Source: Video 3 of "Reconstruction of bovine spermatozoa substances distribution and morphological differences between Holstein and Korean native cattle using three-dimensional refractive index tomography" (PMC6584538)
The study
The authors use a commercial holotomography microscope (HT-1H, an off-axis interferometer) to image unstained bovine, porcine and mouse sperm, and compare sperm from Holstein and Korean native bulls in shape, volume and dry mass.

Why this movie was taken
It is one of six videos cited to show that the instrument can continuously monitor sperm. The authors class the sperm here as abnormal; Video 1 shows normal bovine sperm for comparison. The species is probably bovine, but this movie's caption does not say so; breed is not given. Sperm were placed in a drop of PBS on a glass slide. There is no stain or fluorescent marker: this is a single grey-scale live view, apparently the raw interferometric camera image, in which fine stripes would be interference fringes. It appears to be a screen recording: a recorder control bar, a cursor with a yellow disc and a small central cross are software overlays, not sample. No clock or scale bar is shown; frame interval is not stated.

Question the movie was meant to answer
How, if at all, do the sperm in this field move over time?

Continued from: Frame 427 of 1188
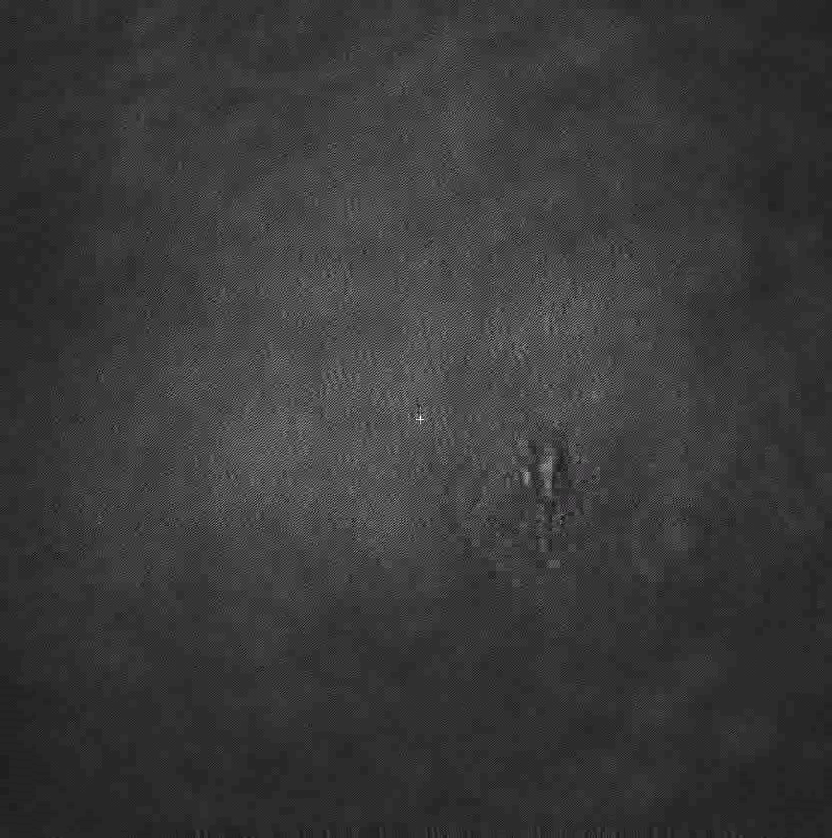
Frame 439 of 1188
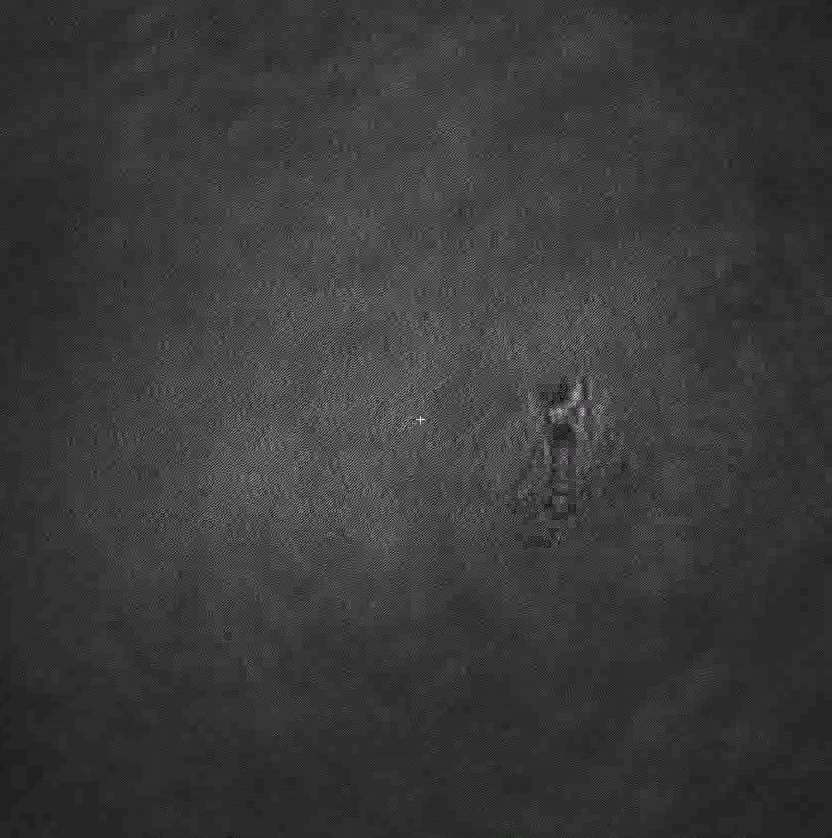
The sperm is still rolling through all three dimensions, as expected if dynein-driven torque acts on a folded cell. It barely changes at first, then swings abruptly from the compact, end-on core into a long rod lying crosswise, with a knob at one end and a bright edge. The rod broadens at once into a fringed hairpin along nearly the same axis, with its fold where the knob was. That fits the cell rolling about its length to turn the fold from edge-on to face-on. The hairpin then breaks into scattered weak spots, and the cell reappears as an upright, banded shaft with a bright, forked end, about a quarter turn from the hairpin.

The rod, hairpin and upright shaft follow one another as stages of a repeating roll and wobble; active flexing could add irregularity. The faded phase is probably a loss of detail in compression, so it does not show that the motors paused. The ring shifts with the stage, and against it the cell's centre moves by only a fraction of its length, a small step in its slow travel.

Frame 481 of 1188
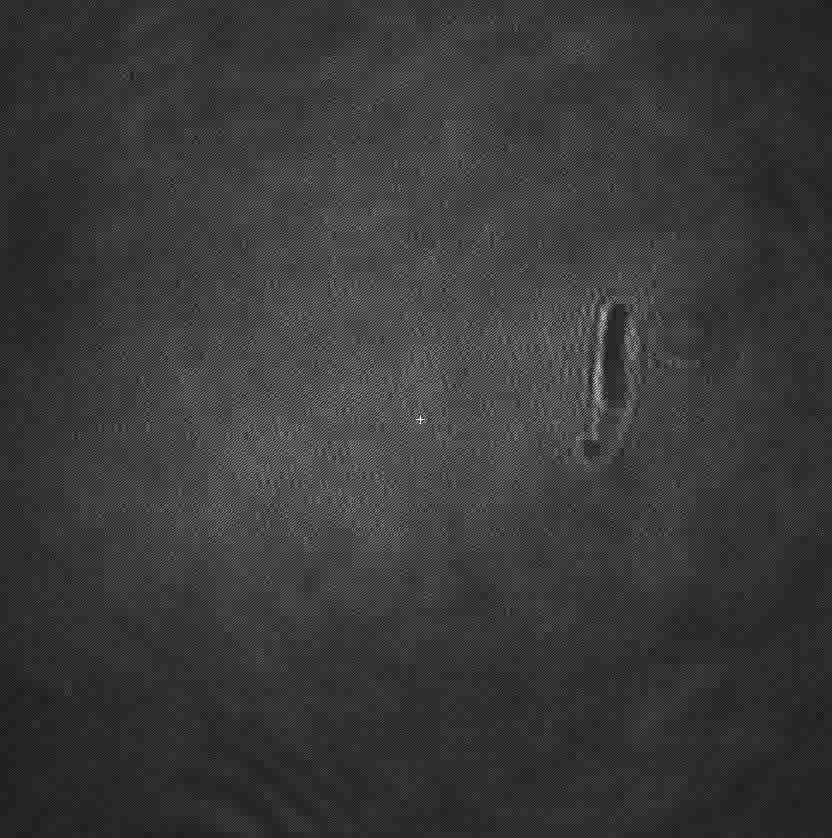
The sperm goes on rolling, with its dynein motors probably turning a folded cell while also edging it forward. The upright shaft swings into a crosswise hairpin, tightens to a small bright hook, then becomes an oblique rod. It next shows a looped U, then an oblique bright edge above a faint oval, which is partly compression residue, and ends as a dense, upright rod.

In this last pose, a smaller dense knob hangs off one end of the rod, joined by a faint curved outline. The knob lies where the bottom of the U was, so it is probably the fold seen edge-on, with the rod being the head and its neighbouring tail. In hairpin mouse sperm the fold often holds a cytoplasmic droplet (PMC9941515), so a small one is possible here, though the open U shows no separate body at its bend.

The ring left by the neighbouring particle holds its place at first, then shifts with the cell, so the stage moved. Against the ring, the sperm advances by nearly half its folded length and begins to pass alongside it, so its slow travel continues.

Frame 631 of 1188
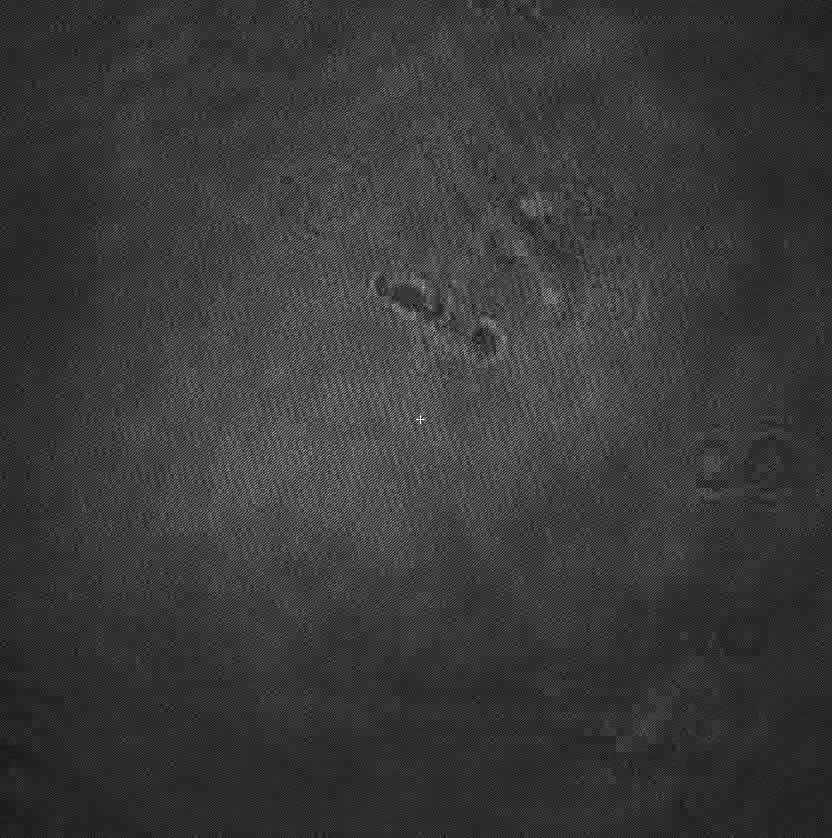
The sperm keeps rolling and makes real, slow headway, covering about one and a half of its folded lengths with its fold leading. The dense rod spreads into a broad, blurred hairpin, then returns as a rod with a knob at one end, and by frame 577 as an elongated head joined to a round knob. In the next clear view the knob is gone and an open loop of tail curves at the same end, with the head on its other limb. The knob is therefore best explained as the fold seen edge-on, dense because light then runs along the bent tail. The interval ends with head and fold as two dense bodies joined by a thin bridge.

Ring, sperm and an incoming long filament make large shifts together, best explained by stage movement. Measured against the ring, however, the sperm passes from one side to the other, its heading bending gradually from earlier. That argues against a tether. The fold points along the path throughout, so propulsion by the trailing tail is likely, though one stretch alone could still be fluid drift.

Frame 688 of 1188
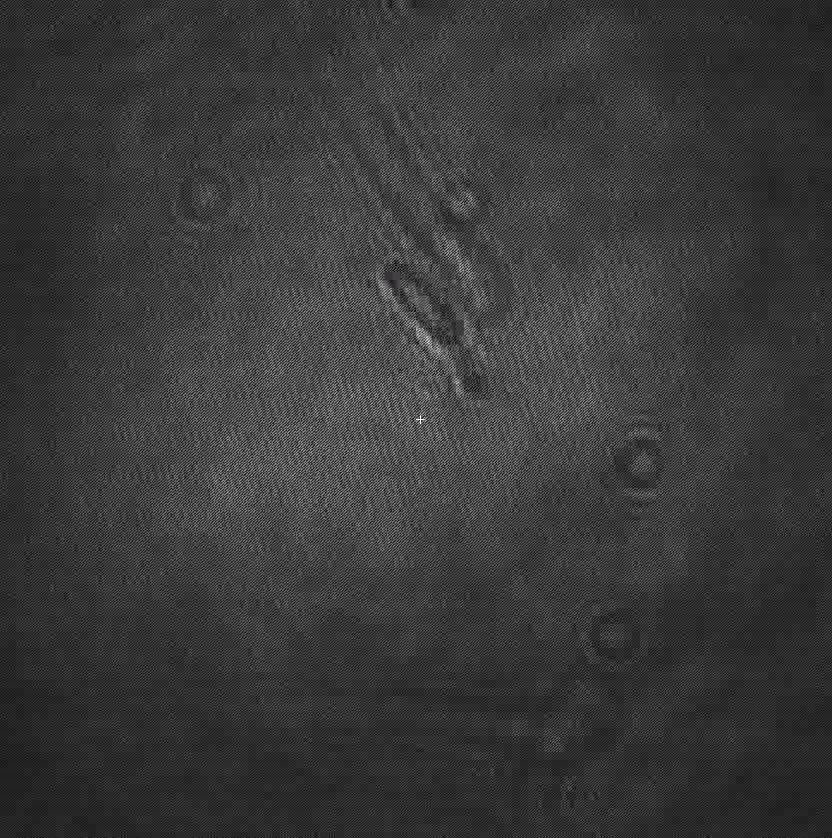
The sperm is still rolling, probably under continued flagellar torque, and it continues its slow, fold-first travel. Its dense two-bodied form fades to a weak hairpin, swings to a rod with a knob at its lower end, thickens to a leaf-like outline, and opens again into a hairpin. It ends as a narrow, closed oval tapering through a short stalk to a dense knob.

This clearer view shows a stable architecture turning in space. Knob and hairpin bend alternate at the same end of the cell, so the knob is probably the fold seen edge-on, the oval the head, and the stalk the stretch of midpiece between them. A droplet lodged in the fold is not excluded, but the open views need none.

The long, blunt-ended filament nearby, perhaps another sperm's tail, keeps its form and moves only in step with the rings, so the stage shifted while that object stayed inert. Against these references the rolling cell gains a little over half its folded length, at about its earlier pace, so the headway is being sustained.

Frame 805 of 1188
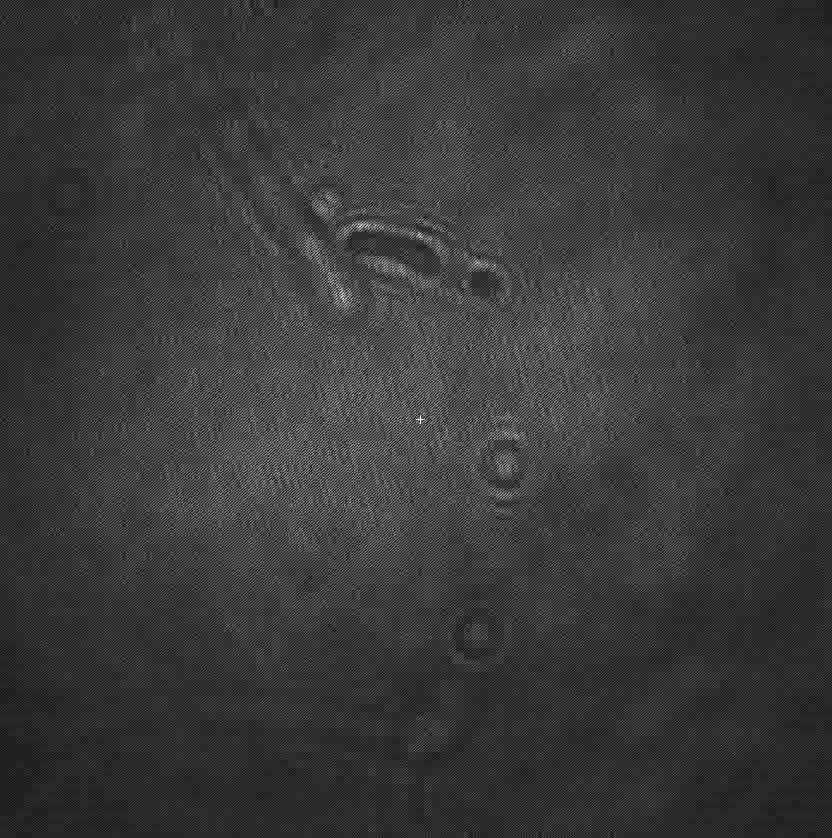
The sperm travels about its own folded length while rolling, so its motors are probably giving slight net thrust as well as torque. With the neighbouring rings still, it shortens to a small hook and spreads into a blur across the blunt end of the filament. It then shrinks to a compact core and lengthens obliquely before emerging on the filament's other side. The final sideways jump of rings and filament is stage movement, but the crossing remains after subtracting it. The path also keeps bending to the same side as before, and the fold still leads, which a uniform drift of the fluid would not explain.

The filament does not visibly bend or follow, so the sperm probably passed above or below it without sticking, which fits their separation in depth.

The oval and knob return joined by a short, faint stalk, with the long axis turned. Their survival through several poses supports a lasting structure: a smooth, filled oval that is probably the head face-on, and the tail's fold seen edge-on as the knob. The flagellar beat is still unresolved.

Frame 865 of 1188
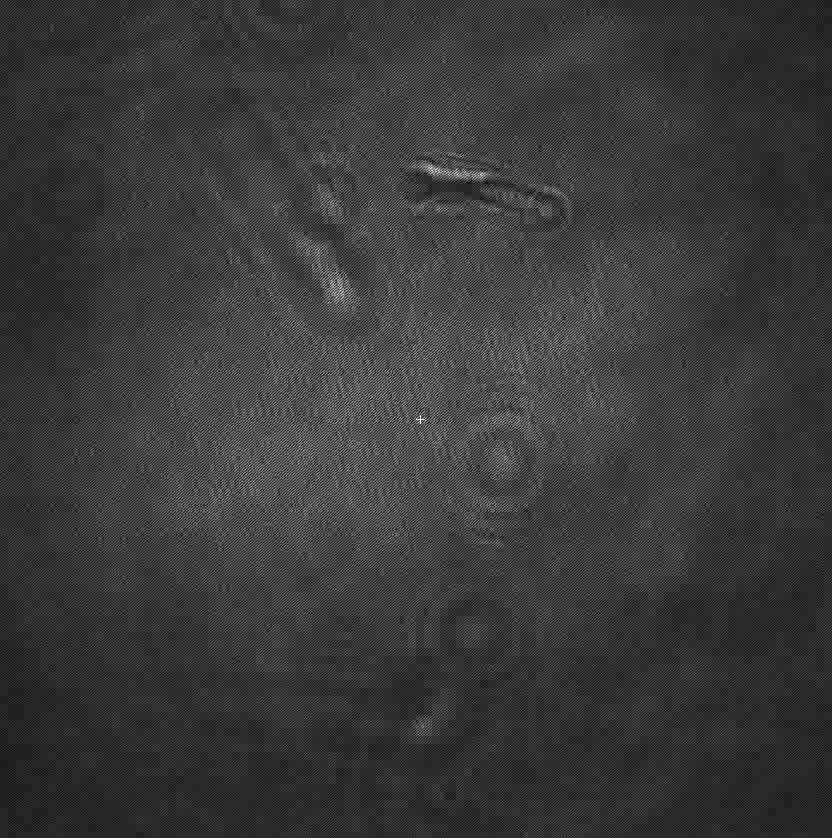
The sperm rolls from a broad view to a narrow one, still turning under what is probably flagellar torque. The oval and knob first open into a hairpin whose bend lies where the knob was, which again marks the knob as the fold seen edge-on. A faint hook, a blurred crosswise form, an upright rod and a compact core follow, before a slim shaft with a rounded end appears. The shaft is about as long as the earlier oval plus knob, but its thicker part is much narrower, which fits a flattened head turning edge-on.

A curved outline now wraps the rounded end and runs into the shaft, as expected of a midpiece or tail that doubles back there. The knob's paler centre may only reflect focus: the rings and filament blur late in this interval as the cell sharpens, so refocusing is likely, again placing the cell at another depth, probably farther from them than before.

The rings barely shift sideways while the sperm moves a little over half its length farther from the filament. Its heading turns further the same way, with the fold in front, which favours active if inefficient swimming over simple drift.

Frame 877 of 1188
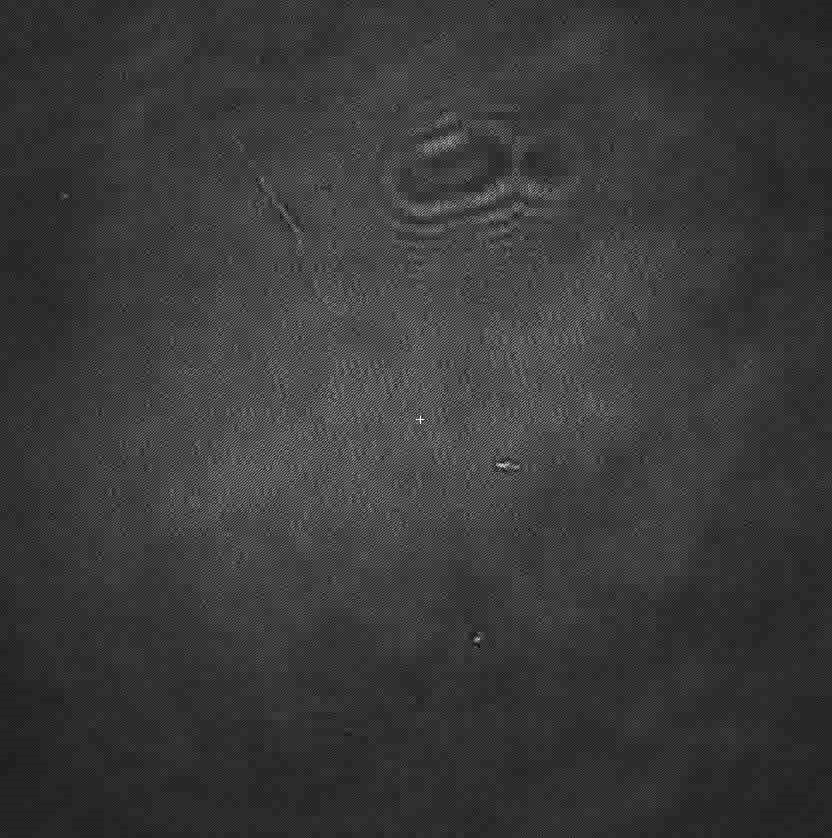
The sperm holds almost the same place and long axis, still free of the plane where its neighbours lie, so this interval adds no visible headway. The ring-shaped neighbours and the filament sharpen without shifting sideways while the cell dissolves into nested fringes. That is refocusing onto the neighbours' plane, probably the glass, and not the sperm swelling.

The cell reappears as a large lobe joined at a narrow waist to a smaller one, with the small lobe where the knob was. The two-part architecture therefore persists, and the cell has not flipped end for end. It may have rolled from edge-on toward face-on, but defocus also broadens it, and compression residue hides the steps between, so motor activity cannot be judged here.

In focus, the rings become tiny specks, probably debris, and the filament a thin line with a denser stretch, plausibly a sperm tail fragment. I would correct my earlier description: its broad, blunt end was largely a defocus effect.

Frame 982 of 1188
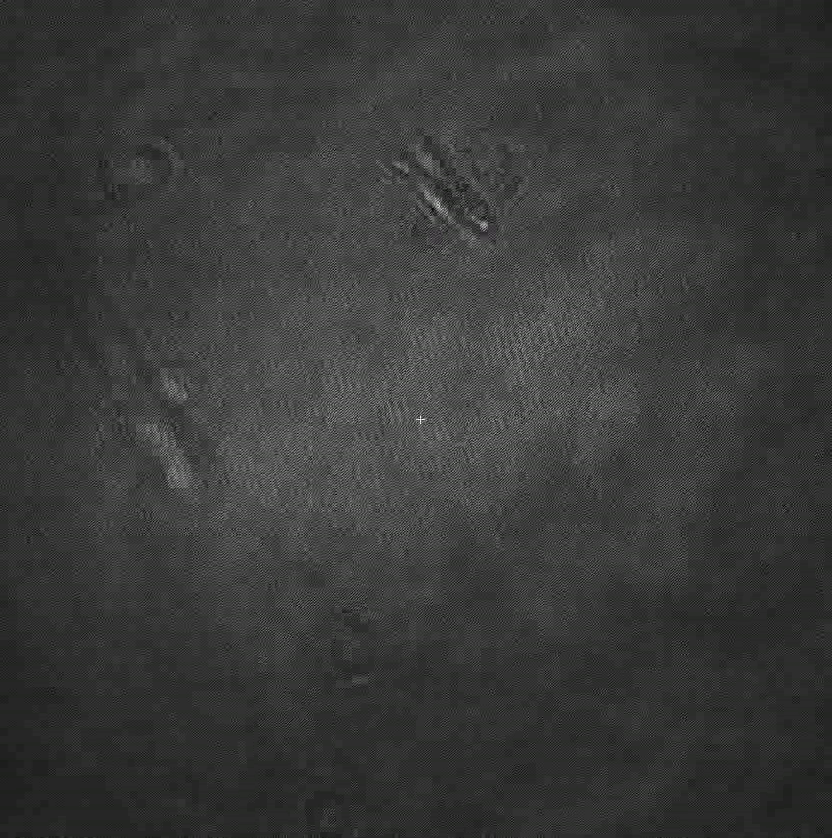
The sperm makes about one and a half folded lengths of headway while still rolling, so a folded but active flagellum is probably yielding a little net thrust. Its dense body swings upright, then lies obliquely with the smaller lobe again at the leading end. By the current frame it has narrowed to a rod with a bright tip. Clear views on the way show an open loop with the head on one limb, then a head with a hooked tail, so the same folded architecture survives.

Measured against the debris specks, which barely move at first, the cell travels about its own length away from the filament until it reaches the edge of the field. The specks, filament and sperm then shift with the stage as it is brought back, and after subtraction the cell has gone further. The heading is not fixed but keeps curving to the same side as before, and the fold points along it. Rolling averages out the sideways pushes, so a rolling cell can still hold such a smooth path.

The specks blur into rings as the cell sharpens; this refocusing explains much of its apparent narrowing and again separates it in depth.

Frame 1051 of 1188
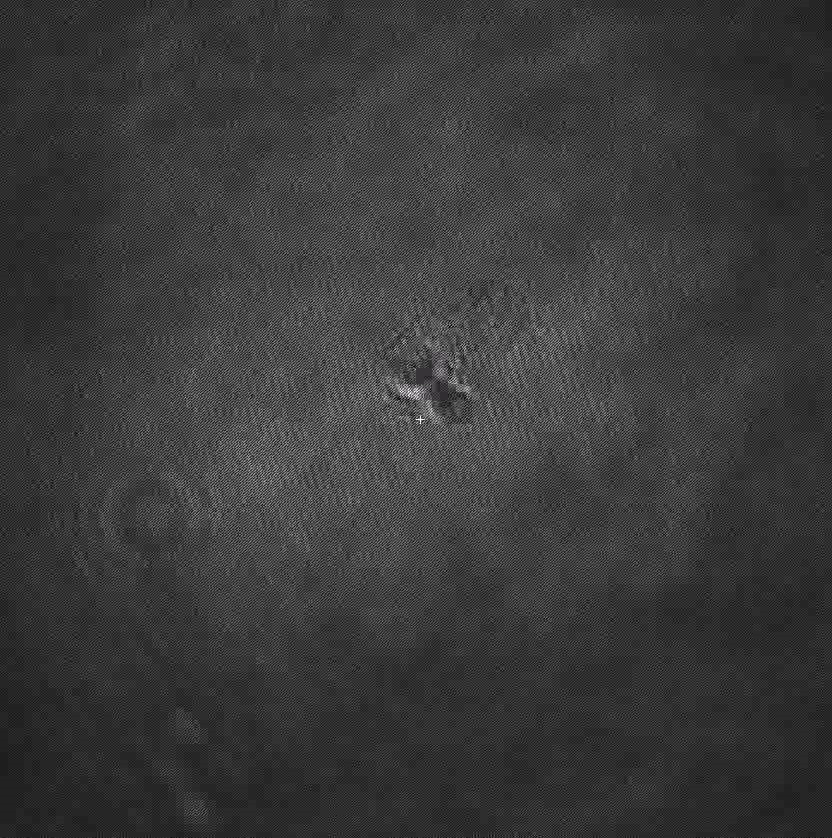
The sperm keeps travelling fold first as it rolls, and it probably also lies higher above the debris than before. The stage carries cell, ring and filament together, probably as the operator follows the cell, but the sperm shifts only about half as far as they do. Relative to them it has therefore gone about one of its own lengths, still away from the filament.

Clear views alternate between a head with a round knob and a head with a hooked tail curling over at the same, leading end. The last steps shorten the cell to a compact body with dense lobes, as expected if it tilts toward end-on about once per roll, probably under dynein-driven torque.

The debris rings look about half as wide again as earlier, so focus now lies farther from their plane, yet the cell is sharp. A small bright spot in focus at nearly the cell's depth keeps a constant distance from the ring. If it is suspended, there is little flow at that depth; if it sticks to an upper surface, the sperm swims near that surface. Either way, fluid drift looks less likely than weak flagellar thrust.

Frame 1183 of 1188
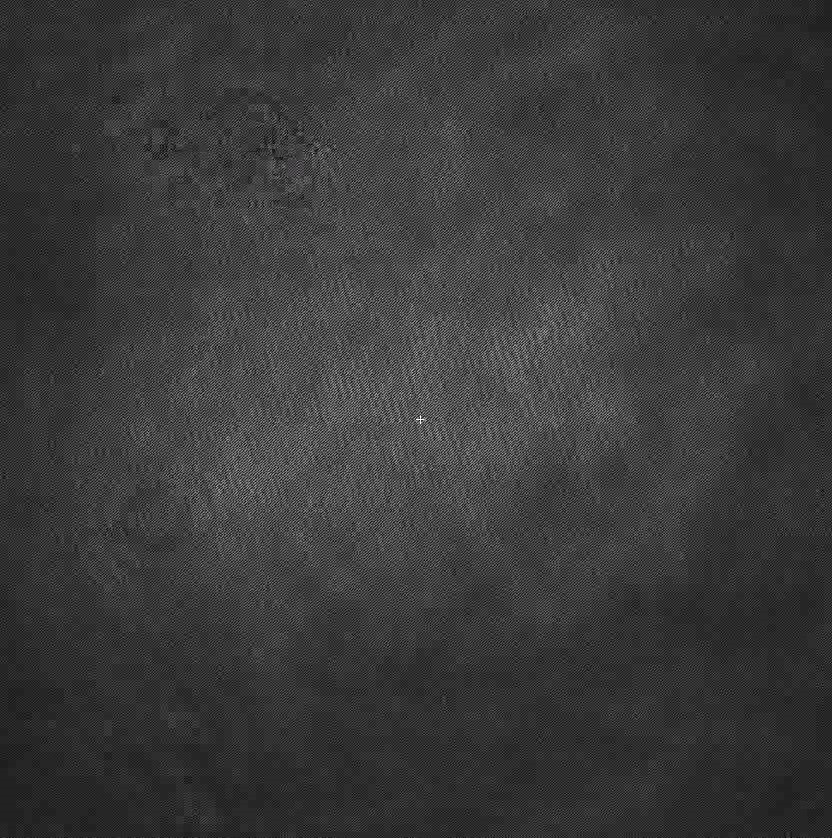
The sperm keeps rolling and covers about one and a half of its own lengths, again without any sign of a tether. Its short, dense-lobed form opens into a loop with the head inside it, then resolves into a slim shaft with a round knob at the leading end, and later into a head with a hooked tail. Knob, hook and loop appear at the same end, so they are views of one fold turning in space. Similar poses return about every twelve frames, which suggests a regular roll.

The debris ring barely moves at first, then makes a small stage-driven shift that later reverses, so most of the displacement belongs to the cell. The in-focus spot near the cell's depth keeps its distance from the ring throughout, while the cell moves away from both and its path bends further to the same side. Passive drift past a spot that stays still is hard to square with this; weak thrust from an off-axis beat fits better.

The cell seems to dissolve into specks at the end. It was still sharp a few frames earlier, and similar smears between full frames came before, so this is loss of detail in compression and not a sign that dynein stopped.

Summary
In a mammalian sperm, dynein slides the axoneme's microtubule doublets, and bending waves normally turn that work into forward thrust. The sperm here has its tail folded back on itself like a hairpin, with the head on one limb and the free flagellum running back past the head. As it rolls, the fold looks like an arch or loop when face-on and like a dense knob when edge-on (knob at frames 121, 577 and 805, open loop in the next clear views). Similar poses return about every 12 frames. While rolling, the cell also travels slowly, with the fold in front. Against fixed debris it advances roughly one folded length per 90 frames through most of the movie. Its path from frame 193 to 1165 follows about three quarters of a circle, some five folded lengths across. It crosses a filament near frames 745–805 without visibly sticking, and lies higher above the debris late on. Dynein-driven torque and thrust are my inference, since no bending wave was followed. Real times are unknown; frame numbers give order only.

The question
The movie answers the question for one cell: it rolls rapidly around a persistent fold and swims slowly, fold first, along a wide curve that runs anticlockwise as viewed. Frames 1–31 show the rolling against a fixed neighbour; frames 193–1165 show the travel once stage shifts are subtracted. Several observations favour swimming over drift: the heading turns smoothly through most of a circle, the fold turns with it, the free tail trails and points a different way in successive clear views (193–301), and a spot in focus near the cell's depth stays still while the cell passes (1021–1165). If that spot sticks to a surface, flow away from the surface is not fully excluded. The movie does not give beat frequency, speed or rolling rate in real units. Refocusing, stage movement and compression hide some steps; the fading at the end is compression. One cell cannot represent abnormal sperm generally. The compact body in frame 1 showed no movement of its own before leaving view.

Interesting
1. The sperm swims with its fold in front, so its head points backward. In mice lacking ODF4, hairpin sperm also progress backward, with an immotile midpiece and a beating principal piece (PMC9941515). I am fairly confident of the fold-first travel, less so of the same mechanism here. High-speed imaging of the trailing tail could show whether only the part beyond the fold beats.

2. The knob is probably the fold seen edge-on, because an open loop replaces it at the same end. A small cytoplasmic droplet lodged in the fold is not excluded; hairpin mouse sperm often keep one (PMC9941515). A refractive index tomogram with a mitochondrial stain could decide. In that study, lower osmolarity made more normal sperm fold, so measuring the PBS and comparing media would test whether this fold arose during preparation.

3. The sperm rolls regularly yet curves steadily. Mouse sperm that roll tend to swim straight on average, while non-rolling ones circle (PMC4354980), so the rigid fold may act like a skewed propeller, or a nearby surface may bend the path. My confidence is low. Tracer beads at the cell's depth, immotile folded sperm as a control, and three-dimensional tracking would test this.

